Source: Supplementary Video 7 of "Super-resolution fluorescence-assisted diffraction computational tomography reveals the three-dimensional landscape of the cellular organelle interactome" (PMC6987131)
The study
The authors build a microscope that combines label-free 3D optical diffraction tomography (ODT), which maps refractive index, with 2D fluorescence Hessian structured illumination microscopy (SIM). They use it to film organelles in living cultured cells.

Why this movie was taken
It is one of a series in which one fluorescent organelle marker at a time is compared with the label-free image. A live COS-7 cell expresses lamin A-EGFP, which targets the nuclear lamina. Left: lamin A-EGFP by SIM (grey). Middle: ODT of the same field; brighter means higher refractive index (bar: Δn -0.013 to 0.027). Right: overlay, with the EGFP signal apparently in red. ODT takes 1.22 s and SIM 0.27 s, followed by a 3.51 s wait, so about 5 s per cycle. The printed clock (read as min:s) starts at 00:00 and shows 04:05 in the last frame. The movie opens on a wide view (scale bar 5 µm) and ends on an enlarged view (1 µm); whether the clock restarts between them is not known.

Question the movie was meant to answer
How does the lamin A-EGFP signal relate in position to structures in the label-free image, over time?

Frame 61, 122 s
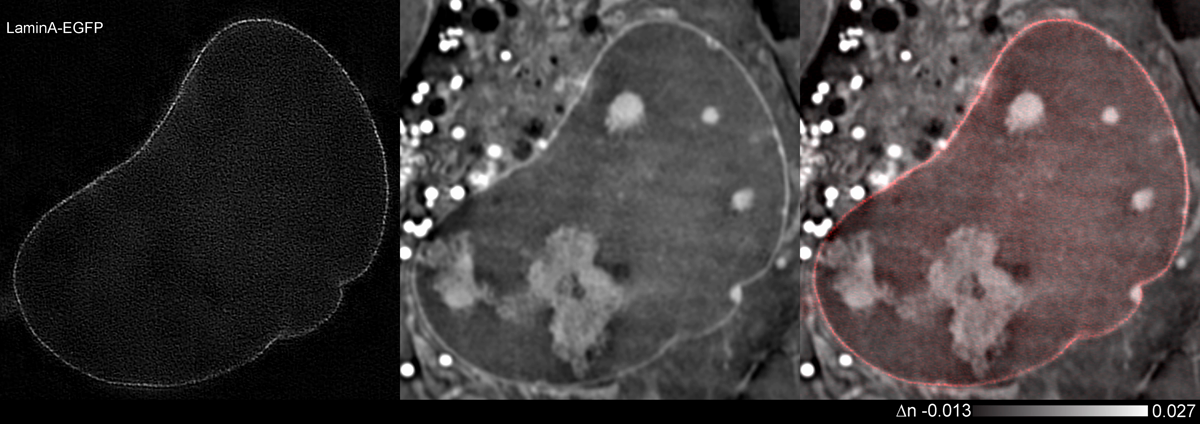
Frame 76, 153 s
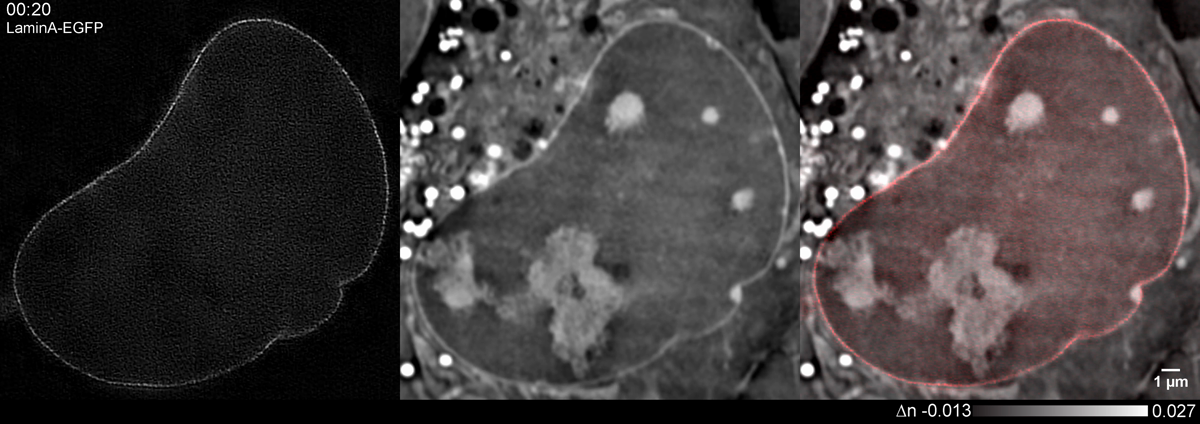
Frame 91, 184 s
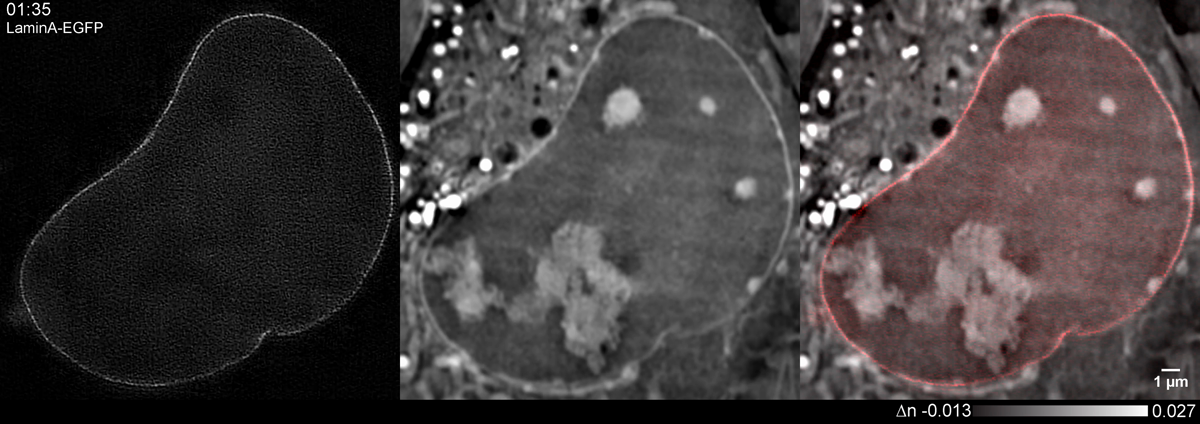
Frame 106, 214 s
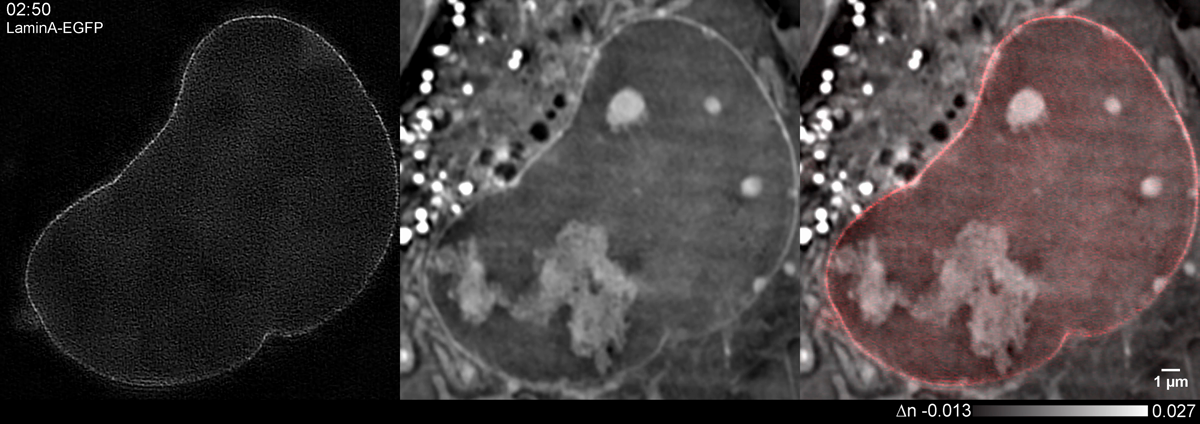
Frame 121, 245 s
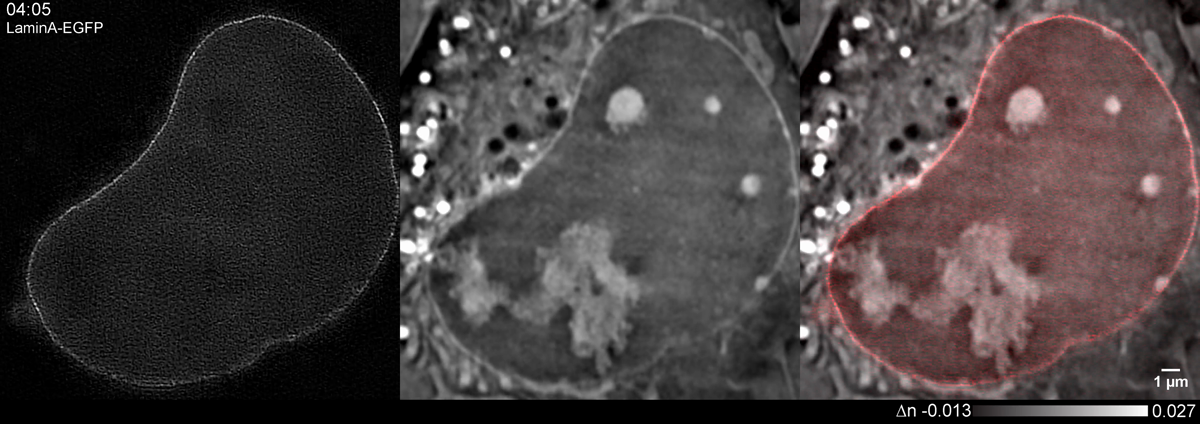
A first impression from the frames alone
The fold stays near its place in the cytoplasm while the nucleus turns through it. Seen: nucleoli and dense beads on the envelope turn together by 4-5° (mostly 00:25-02:15). That should carry nuclear material at the notch about a micrometre, yet the notch stays within roughly half a micrometre of its cytoplasmic place and sharpens. Lamin A-EGFP and the index line both follow it. Inference: the lamina may pass through a standing fold held from outside, as a travelling wave of bending, instead of carrying a fixed crease. Lamina is usually treated as solid-like over minutes, so a sliding fold would show that it can bend and unbend reversibly.

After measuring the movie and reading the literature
Nuclear dent slips once, then rides along
In one living cell, a small dent in the envelope of a slowly turning nucleus slipped back by about one micrometre as a neighbouring dent opened, and afterwards mostly rode along with the nucleus while wandering by nearly half a micrometre.

The tests that would decide this claim could not be run: lamina marks beside the notch and the raw ODT stack are not in the movie. All that follows is one fold in one nucleus.

The turn is real. Five nucleolar landmarks rotate 4.3° over four minutes, mostly between 00:30 and 02:15, and beads on the envelope move with them. Envelope at the lower notch should travel about 1.2 µm. Over the whole movie the notch itself ends only 2-4 px from where it began, about 0.2 µm, and stays within about half a micrometre of that place. That part of the first reader's observation holds.

The net figure misleads, however. Seen from the nucleus, nearly all of the shift, about 20 px or 1.1 µm, happens between frames 79 and 85. From frame 85 to the end the notch keeps nearly the same mean place in the nuclear frame, wandering by about 0.4 µm either way. Between frames 85 and 104 it moves with the nucleus (slope 0.69 in lamin, 0.94 in index), and from frame 82 on it is no steadier in the cytoplasm than in the nucleus. The reader's window, frames 83-114, begins in the middle of the slip and has a net turn of only 2.2°. The fold deepens until frame 111 and then flattens.

Some measurements still favour a hold from outside. In 10 of 11 frame pairs the outline around the notch fits no motion better than a turn, while the concave side fits a turn in 11 of 11. Over frames 83-114 the notch moves 3-5 px when the material moves 12. So a loose hold is not excluded.

The single slip coincides with another event: the upper notch had been deepening while its bead lagged, and it opened within two frames as the lower notch jumped 13-14 px the other way. Stress passing between neighbouring folds is my preferred account, at about 45%, but one coincidence does not show cause, and a second slip at frames 104-111 has no such partner. A tilted groove cut at changing depth remains at about 30%: kink depth and tip height vary together (r = -0.85), though nuclear area and texture show no jump.

The source paper shows this cell in Fig. 3e only to identify the nuclear envelope. Transient dents in moving fibroblast nuclei are already known, as is excess lamina stored in folds. This is a modest natural example of known behaviour; a travelling bend through a standing fold is not supported.

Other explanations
1) Tilted groove cut at changing depth (about 30%). Needs the ODT stack; not available, so not run. For: one plane shown; kink depth varies with tip y (r = -0.85); the lower rim fades late; one small nucleolus shrinks late, about 290 to 253 px. Against: large nucleolus (954-1048 px), nuclear area and texture show no jump at the slips.
2) Fold loosely held by the cytoplasm, lamina passing through (about 20%; a steady travelling wave under 5%). For: net displacement over the whole movie near zero; notch moves about a third of the material's net motion in 83-114; outline test 10 of 11. Against: slopes 0.5-0.9 after the first slip, equal scatter in both frames after 82, almost no net shift in the nuclear frame after 85.
3) Crease fixed in the lamina throughout (under 5%). Against: the 20 px shift in 79-85 and the 8-9 px slip in 104-111 with the nucleus nearly still.
4) Drift, display or tracking artefact (under 5%). Against: cytoplasm nearly still, nucleoli turn, both channels agree.

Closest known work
Nearest: PMC9376816 (opened, passages): fibroblast nuclei pass thin posts with transient deep invaginations that continually form and vanish while the nucleus moves on, with lamin A/C giving drop-like behaviour. Same: small reversible dents in a moving nucleus with overall shape kept. Differs: engineered obstacles, translation, mostly tens of minutes. Left as new: only a single sub-micrometre to micrometre-scale relocation of a natural dent in a turning nucleus, coinciding with a neighbouring fold's opening. PMC10308086 (opened, passages): excess lamina area stored in folds, bending thought minor; no tracking of a fold in a turning nucleus in the passages read. PMC10076026 and PMC13650492 (search openings only): nuclear invaginations and wrinkles under cytoskeletal or geometric control.

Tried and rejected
My first submission read the data as a dent that stays behind and is held from outside. The nuclear-frame positions and scatter in checks contradict this after frame 85, so it is withdrawn. Texture matching near the fold mostly returned zero motion even where nucleoli moved, because a fixed image pattern dominates. First ODT traces jumped into the nucleus and were redone along the lamin trace. Outline rotation matched nucleoli to frame 100 (-2.92 versus -2.95°) but fell short at 121 (-1.0 versus -2.6°), so 'the outline turns with the nucleus' is only approximate. Perimeter stayed 1182-1200 px, which decides nothing. The enlarged view replays the wide view's clock, so it is no repeat.

